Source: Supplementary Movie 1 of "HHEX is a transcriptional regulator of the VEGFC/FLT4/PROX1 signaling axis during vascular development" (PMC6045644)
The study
The authors use zebrafish hhex mutants made with TALENs, conditional mouse knockouts and cultured human endothelial cells to ask what Hhex does in the development of blood and lymphatic vessels.

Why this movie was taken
It is the wild-type reference for a matching movie of an hhex mutant. A living, anaesthetised Tg(kdrl:EGFP) wild-type embryo, mounted in low-melting agarose at 28 °C, is filmed from 32 to 48 hours post fertilization on a Zeiss Cell Observer SD microscope. EGFP marks endothelial cells, the cells that line vessels. There is one panel, a view of the trunk vasculature, shown in what appears to be inverted greyscale, so darker means more EGFP. The methods give one image every 30 min, but the file has 54 frames, more than that interval would give over 16 h, so the exact time per frame is unsure. No clock or scale bar is visible in the two frames seen, and no scale is stated.

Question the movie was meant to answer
How do the endothelial cells and vessels of the trunk behave over this period in a normal embryo?

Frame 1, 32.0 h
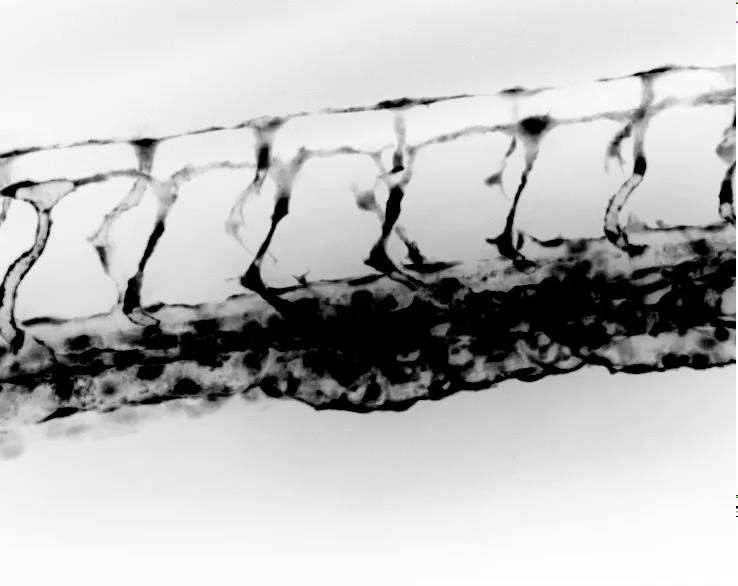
Endothelial cells in this wild-type trunk have already built the first vascular circuit and are now remodelling it. In zebrafish, aortic cells sprout between the somites under Vegfa and Notch control, and their leading cells join dorsally as the dorsal longitudinal anastomotic vessel. From about this age, Vegfc–Flt4 signalling drives a second wave from the posterior cardinal vein. Some of these sprouts connect to intersegmental vessels and turn them into veins, while others supply lymphatic precursors. The movie sets the normal course of these steps, against which loss of Hhex can be judged.

The kdrl reporter shows intersegmental vessels rising from the aorta to two dorsal longitudinal tracts, probably the left and right sides seen obliquely. Some vessels have paired walls around a paler core, so they have probably opened a lumen, while others remain thin or solid-looking. Several fainter branches seem to end midway, either because they are incomplete or because they leave the imaged depth. Near the aortic roof, short spiky processes and a stubby branch beside an intersegmental base could be early secondary sprouts, but their origin is hidden by the dense axial signal. Below the aorta, the venous endothelium forms a perforated network, so this bed is probably still being remodelled.

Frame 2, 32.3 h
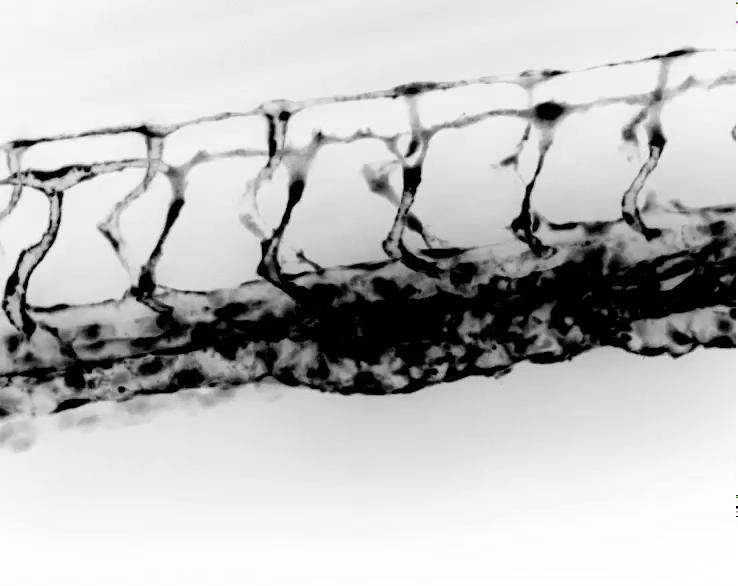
Endothelial cells are converting solid-looking intersegmental vessels into tubes. In the central vessel, the lower part now has two kdrl-positive walls around a pale core, while the part above stays dense. A neighbouring vessel has begun to clear near its base, and a dorsal segment two walls wide has also appeared. In other zebrafish work, aortic blood pressure pushes apical membrane into cells and cell junctions to inflate the lumen. Clearing of the lower vessel before its upper part fits this, but flow is not visible here, and a focus shift could add to the change.

A spiky process near the aortic roof has lengthened into a thin stalk with a knobbed tip, leaning toward the next intersegmental vessel. It is probing actively, but whether it comes from artery or vein remains hidden. The stubby branch noted earlier is probably part of the far-side intersegmental vessel rather than a secondary sprout, since it lines up with the faint branch behind; its dense cell body now lies further dorsally.

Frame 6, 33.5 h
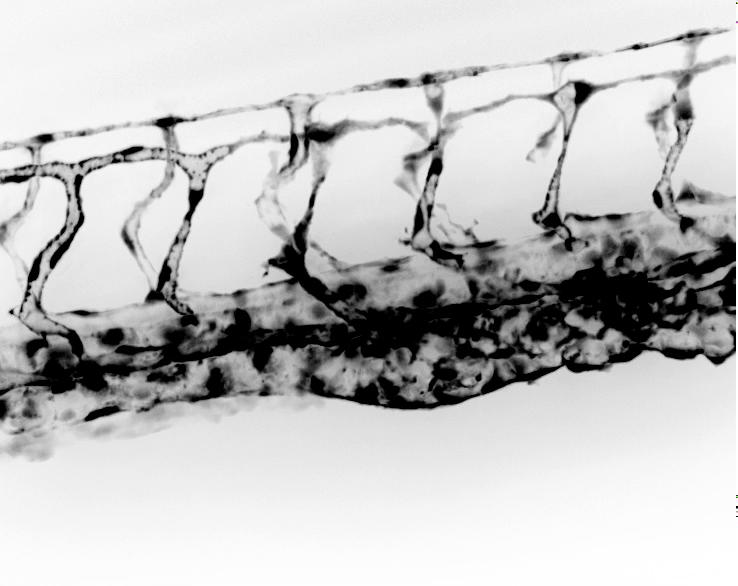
Endothelial cells are opening lumens that do not yet stay open. The central intersegmental vessel, patent low down at 32.3 h, collapsed to a dense cord at 32.6–32.9 h, then reopened from its base into a wider tube by 33.5 h. The vessel just left of centre and the rightmost one lost their pale cores in the same half hour, the rightmost reopening by 33.2 h, while the near-side vessel toward the left end narrowed near its base without closing throughout. Closure of several tubes together suggests a shared drop in driving pressure. Yet the vessel right of centre opened its base at just that time, so immature walls or incomplete connections probably matter too; flow is not visible.

Where a dense stalk lay over the aorta near the leftmost intersegmental base, endothelium now runs continuously with that base. This could be a venous secondary sprout joining it. The thick cord below the vessel just left of centre, heading toward the vein, may be another, but it became clearer partly because the axial signal paled.

The knobbed process noted earlier was probably the far-side vessel's base, since it now lines up with that vessel.

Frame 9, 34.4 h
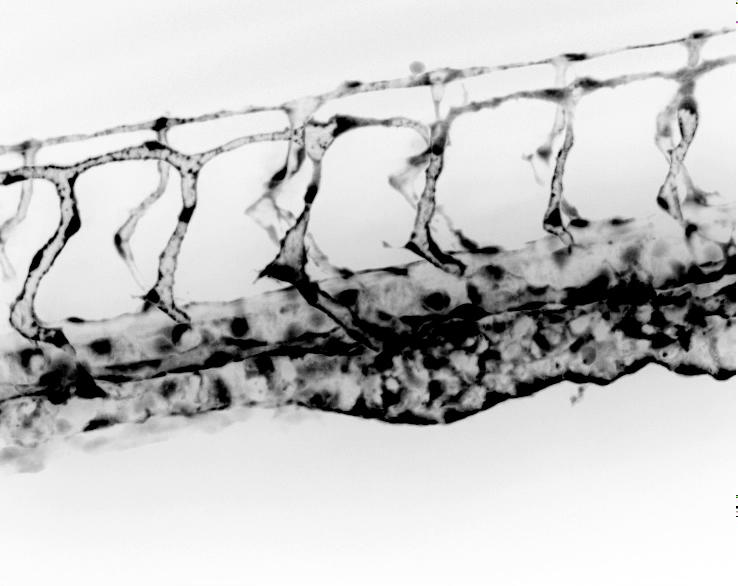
Endothelial cells are now holding lumens open in most near-side intersegmental vessels, and the vessel just left of centre is catching up. Its base swelled into a pale-cored funnel by about 34.1 h, and its dorsal junction opened by 34.4 h. A dense stretch remains between them, perhaps a cell body or an unopened segment, so the lumen seems to be forming from both ends. The next vessel has stayed wide since 33.8 h. The one beyond it closed dorsally, then reopened as dense endothelium dispersed from its dorsal junction, so pressure or tube support probably still fluctuates.

The thick cord toward the vein now has two walls around a paler core along part of its length. This strengthens the case for a venous connection, although its lower attachment and any remaining aortic link are hidden. At the leftmost base, the apparent join has become less continuous, so it is not yet secure.

Behind the central vessel, spiky processes have given way to a thicker strand reaching the aortic roof, probably a consolidating far-side vessel base.

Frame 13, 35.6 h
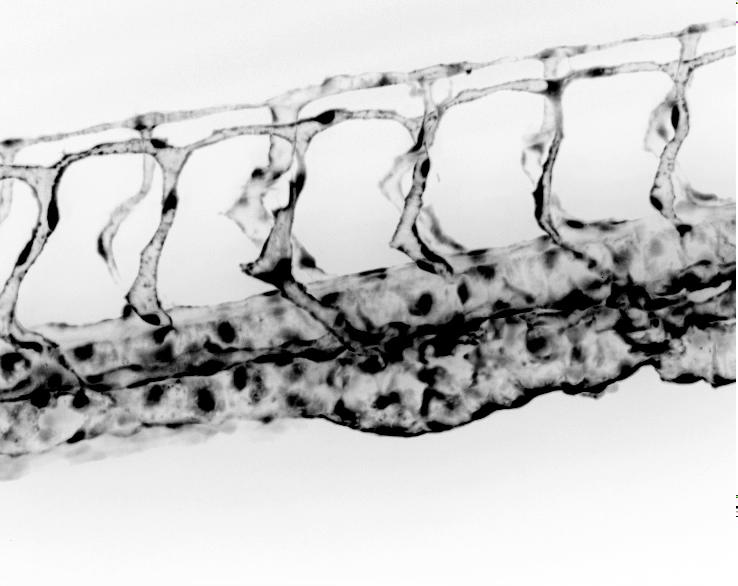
Endothelial cells are widening a probable venous connection into a tube. The link below the vessel just left of centre opened most clearly by 35.0–35.3 h, and its two walls now flank a pale core almost to the vein. A dense cell mass still separates this core from the funnel above, with a second dense stretch higher up, so a continuous channel is not shown. In other zebrafish work, such three-way joins turn an intersegmental vessel venous once its aortic link regresses (PMC6737902). That link is hidden here.

At the leftmost base, the dense endothelium has thinned into a strand crossing the aorta toward the vein, restoring the apparent join. A vessel right of centre has gained a similar strand, perhaps another venous connection.

The rightmost near-side vessel and part of the far dorsal tract have widened, suggesting that lumen opening is spreading. The venous bed now shows larger pale spaces and fewer dense partitions, probably because it is merging into broader channels. Part of this clearing is only the EGFP signal fading out of saturation.

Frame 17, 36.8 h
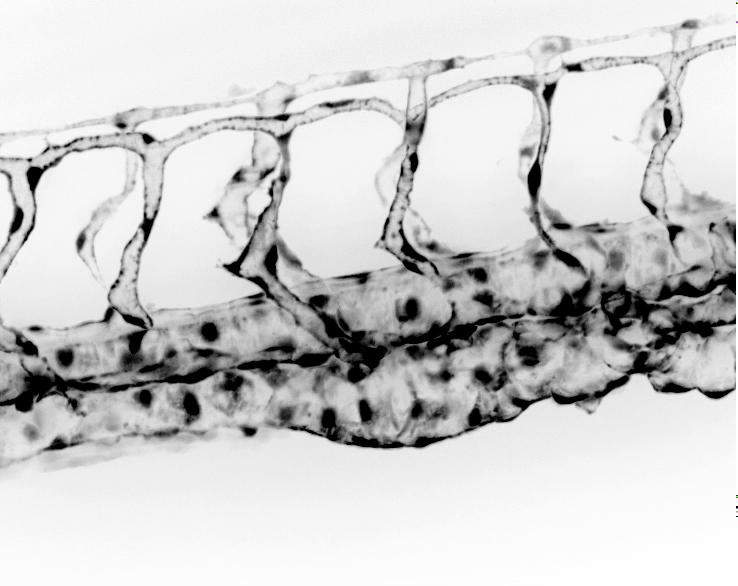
Endothelial cells have joined the probable venous connection to the funnel of the vessel just left of centre. The dense cell mass blocking that junction persisted through 36.2 h, then resolved by 36.5 h into dense bodies along the walls, with a pale core between them that widened by 36.8 h. Cell rearrangement around a connecting lumen could explain this, and division of a cell there is not excluded. The higher dense stretch first thinned, then began to show paired walls, so opening is probably spreading dorsally. The attachment to the vein and any aortic link remain hidden.

The strand below the vessel right of centre thickened across the aorta, strengthening the case for another venous join, yet that vessel narrowed again by 36.8 h. In the wide vessel to the left of the connecting one, a dense cell body slid ventrally, suggesting that endothelial cells still migrate within an open tube. The venous bed lost more dense partitions, supporting its merging into broader channels.

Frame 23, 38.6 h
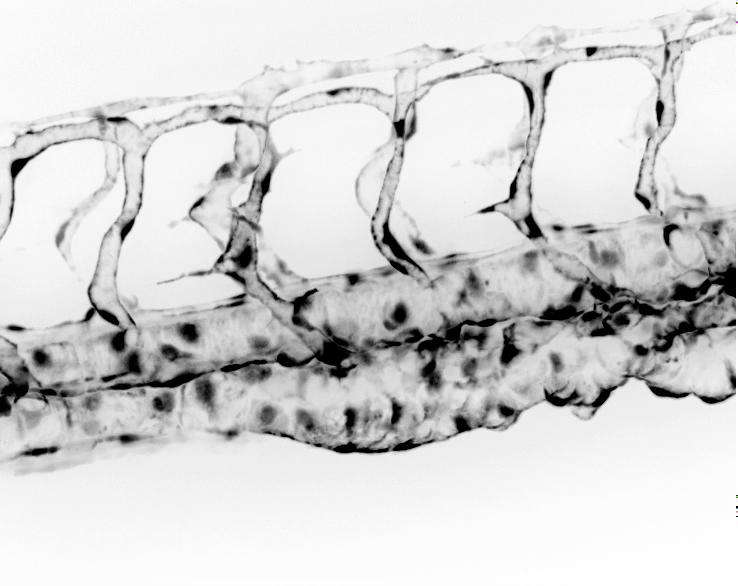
Endothelial cells are starting a new round of sprouting from the two vessels with the clearest probable venous joins. At the bend of the vessel just left of centre, a short spike lengthens from about 37.4 h into a slender process heading left above the aorta, about twice as long by 38.6 h. The vessel right of centre puts out a spiky process by 37.7 h, which partly retracts and thickens into a dense point. A faint far-side cell extends the same way. In other zebrafish work, venous-derived cells leave for the horizontal myoseptum as lymphatic precursors. These may be the start of that, but exploratory protrusion is not excluded.

The strand below the right vessel now has two walls across the aorta, and the vessel above has reopened, supporting a venous connection that is gaining a lumen. Dense endothelium has returned to the left vessel's funnel beside the new process, so the channel there is not settled. Two vessels look arterial at their feet: the wide vessel farther left keeps its base on the aorta beside a small pale opening, and below the rightmost vessel a larger round opening, edged by a dense curved cell, stands out by 38.3 h.

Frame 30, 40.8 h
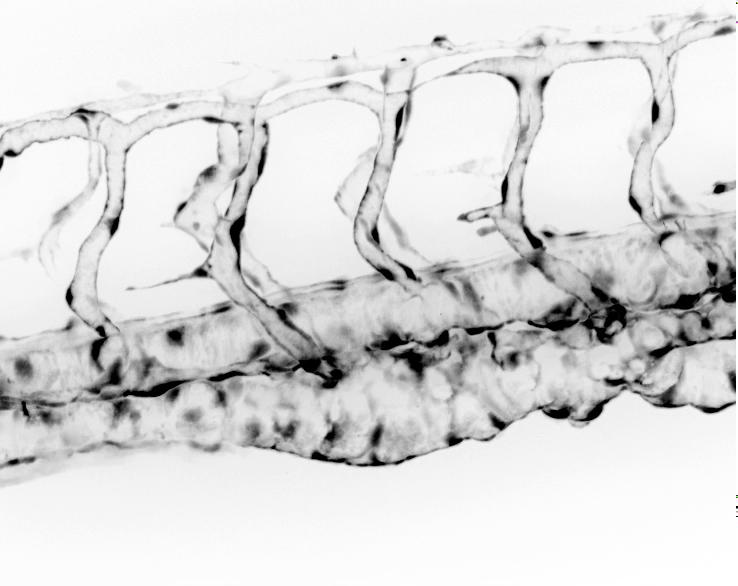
Endothelial cells have now formed a continuous-looking tube from the dorsal vessel to the edge of the vein in the connecting vessel just left of centre. The dense cell mass in its funnel shifted dorsally and flattened along one wall from 39.2 h. By 40.5 h a pale core ran past it and the bend had smoothed, so a cell body probably cleared the lumen by migrating within the wall. In other zebrafish work, endothelial cells migrate against flow in newly venous intersegmental vessels (PMC6294260), and dorsal movement would fit that. A spur beside the aortic roof also withdrew by 39.8 h; it could be a retracting aortic link, but this is a guess. Dense endothelium still hides the venous mouth.

The slender process at the bend lengthened slightly until 39.8 h and then stopped, and a dense cell body now sits at its base just outside the tube. A cell is probably leaving the wall, which favours true sprouting over exploratory protrusion. The right vessel's process extended, shortened and thickened repeatedly, while its venous link widened. The wide vessel farther left pinched in its lower part at 39.2 h and was open again by 39.5 h, so even an established tube can still narrow briefly.

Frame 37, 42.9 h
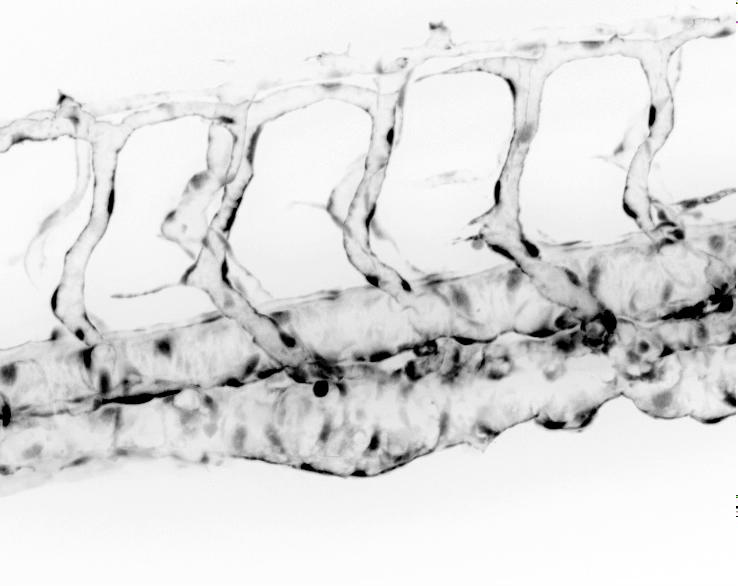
Endothelial cells keep the intersegmental tubes open while the axial vessels continue to reorganise. Toward the right end, a dense rounded cell between aorta and vein at 41.4 h is followed by two adjacent ones at 41.7 h, so it probably divided. Another rounded cell sits at the venous mouth of the vessel just left of centre by 42.9 h. These could be mitotic endothelial cells or blood precursors leaving the aortic floor, which in zebrafish happens at this age, but no cell is seen to exit. Pale gaps between the aortic floor and venous roof have widened since about 42.3 h, suggesting that the two vessels are separating.

The right vessel's process shortened by 41.4 h, then re-extended as spikes from a wall drawn to a point. The left process kept its length, and its base still broadens into the wall, weakening my suggestion that a cell is leaving. Near the right end, a strand above the aorta has lengthened toward the last vessel, perhaps a lymphatic precursor.

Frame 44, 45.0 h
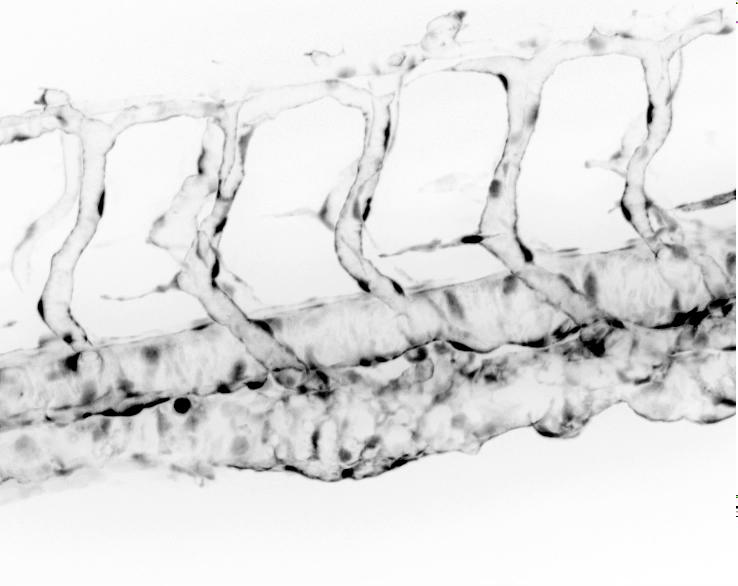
An endothelial cell is probably leaving the connecting vessel right of centre, the clearest sign so far that a venous-linked vessel supplies migrating cells. Its spiky processes consolidated by 43.5 h into one leading process, which reached toward the central vessel by 44.1 h and then lengthened little. The dense cell body followed later, shifting out of the wall into the base by 45.0 h. Its level above the aorta fits a lymphatic precursor heading along the horizontal myoseptum, as known from other zebrafish work, but kdrl alone cannot establish that fate. The left vessel's process stays thin without advancing.

Cells now appear to travel inside the vessels. A dense round cell lies in the tube of the connecting vessel left of centre at 44.7 h only, four lie low in the vein at 43.8 h and soon disperse, and faint streaks cross the aortic lumen at 43.5 and 44.1 h. Together these suggest that blood is flowing and that the venous connection is perfused.

The dense mass where the right vessel meets the vein has partly dispersed, perhaps clearing its outlet. The rounded cell at the left vessel's mouth was gone by 43.5 h without visible daughters there, weakening the mitotic reading; a loosely attached or circulating cell is likelier. Curved cells still cling beneath the aortic floor, perhaps emerging blood precursors, though no exit is resolved.

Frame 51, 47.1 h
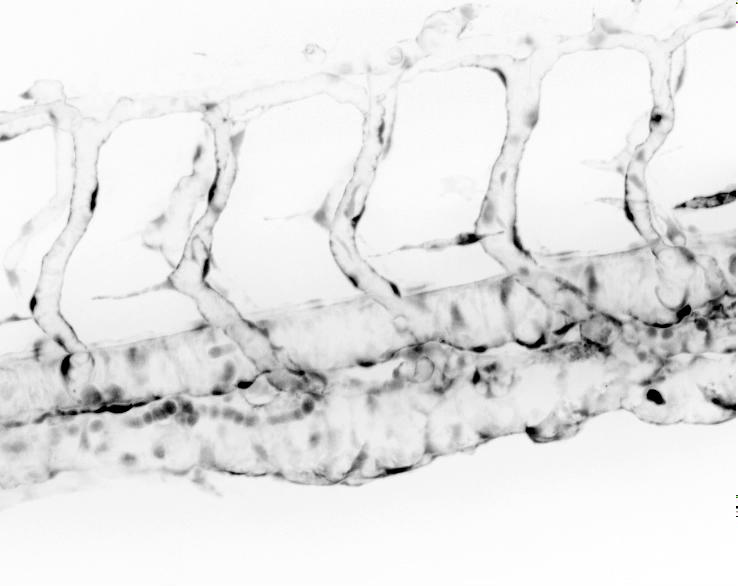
Blood cells keep passing through the axial vessels. At 47.1 h, rounded, weakly kdrl-positive cells form a row along a smooth path in the vein below the connecting vessel left of centre, with others in the aorta; a shorter row lay along the ventral vein wall at 46.2 h. Their regular spacing is best explained by one or a few moving cells caught repeatedly, although several cells travelling together would look alike. The central intersegmental vessel keeps its width meanwhile, so nothing here shows a fall in pressure.

The dense round cell beneath the aortic floor stayed from 45.0 to 45.6 h and was gone by 45.9 h. Others appeared briefly at the venous mouth and floor, so cells probably lodge and detach; an origin in the aortic floor remains unproven. The vein has lost more internal partitions, leaving a more continuous lumen.

The right vessel's sprouting cell stretched its body along its process by 46.5 h but has not detached or advanced, so its departure is slower than I implied. The rightmost vessel also puts out a process from about 45.3 h, which becomes blunt and then lengthens and shortens repeatedly. No venous link is visible below that vessel, so protrusion at this level is not limited to venous-linked vessels.

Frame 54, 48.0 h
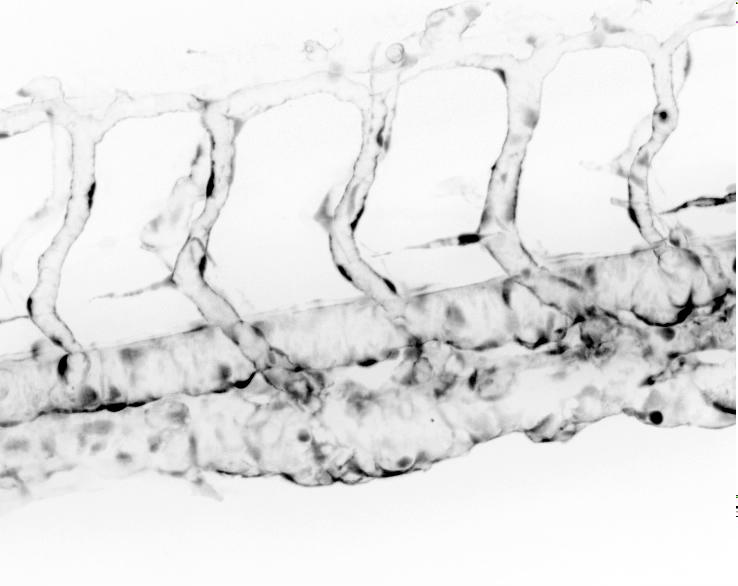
Strongly kdrl-positive cells are moving through or along the vein while its tributaries stay open. The row seen at 47.1 h was gone by 47.4 h. At 47.7 h, elongated dense cells lined the ventral wall, then disappeared by 48.0 h. This favours passing cells, perhaps imaged repeatedly or drawn out by their own motion, over cells settling there. Near the right end, a dense cell appears lobed, teardrop-shaped, then rounded with a tail along that wall. If it is one cell, it is crawling or tethered, perhaps as a blood progenitor, but its identity is unproven.

The right vessel's sprouting cell keeps its body outside the tube, still touching the wall, so departure remains incomplete. The fine process to the left of the central vessel comes from the pointed bend of the far-side vessel behind it. It is no longer seen by 47.7 h, but that bend has also blurred, so it may have left focus rather than withdrawn. At the right end, an incoming cell slims and extends its tip toward the last vessel, supporting active migration. The aortic floor below that vessel remains cupped by dense cells, but none is seen to exit. The movie ends with stable intersegmental tubes and unfinished sprouting.

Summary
Endothelial cells turn a thin early circuit into open, branching tubes, probably through lumen pressure, cell rearrangement and new venous connections. At 32.0 h, many intersegmental vessels are dense cords and the venous bed is partitioned. Their lumens open, but three vessels close together at 32.6–32.9 h. Most near-side vessels are open from 34.4 h, with brief narrowing later in two (36.8–37.1 and 39.2 h). A probable venous link below the vessel just left of centre widens by 35.0–35.3 h. It joins the funnel above by 36.5–36.8 h and forms a continuous-looking tube by 40.5–40.8 h. A second link, farther right, has two walls by 38.6 h. Both linked vessels sprout from about 37.4–37.7 h, at a level and age that fit lymphatic precursors in other zebrafish work. The right sprout's cell body leaves the wall by about 45–46.5 h but has not detached at 48.0 h. The vein loses internal partitions, and pale gaps suggest it is separating from the aorta. From about 43.5 h, cells and streaks inside the vessels suggest flow.

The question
The movie answers this partly. It clearly shows normal endothelium opening and keeping intersegmental lumens (32.0, 34.4 and 38.6 h) and building probable venous connections while other vessels keep bases on the aorta (38.3–42.9 h). It also shows slow sprouting above the aorta (38.6, 42.9 and 48.0 h). The venous bed becomes simpler, most reliably between about 35 and 38.6 h. The earliest change is less certain, because the EGFP signal is saturated at first and fades by about 60% over the movie. In other zebrafish work, loops in the caudal vein plexus also decrease, from about 8 at 36 h to 2 at 54 h (PMC8318303). The movie does not establish arterial, venous or lymphatic fate, because kdrl alone cannot separate them, and overlapping axial signal hides the origin of the venous links. Flow speed is not measured, and thoracic duct formation is not seen. In the matching hhex mutant movie, intersegmental lumens also open, but I see no clear open tube crossing the aorta to the vein and no long sprout above it. That points to venous connection and sprouting as the steps to compare, though it is one embryo of each kind.

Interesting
First, the central vessel, the one just left of it and the rightmost one close together at 32.6–32.9 h, while the vessel right of centre is opening. A shared pressure drop acting on walls of unequal maturity could explain this. I am fairly sure of the closure, less of the cause. Filming a membrane reporter and red blood cells while slowing the heart would test it.

Second, the two venous-linked vessels sprout unequally: the right one moves a cell body out, while the left process stops lengthening at about 39.8 h and stays thin. The rightmost vessel, with no visible venous link, also puts out a process from 45.3 h. In other work, lymphatic precursors typically form where a secondary sprout lets go of an intersegmental vessel that stays arterial (PMC6737902), so these processes need not all be lymphatic. Vegfc, Cxcl12 guidance or Prox1 level may differ. The difference is clear, the cause a guess. Prox1 and flt4 reporters with cell tracking could test it.

Third, dense curved cells cup the aortic floor while rounded cells come and go near the vein (41.4–48.0 h). These could be emerging blood progenitors; confidence is low, since no exit is seen and circulating or dividing cells could look similar. Photoconverting floor cells, with runx1 or cd41 reporters and faster imaging, would test this.

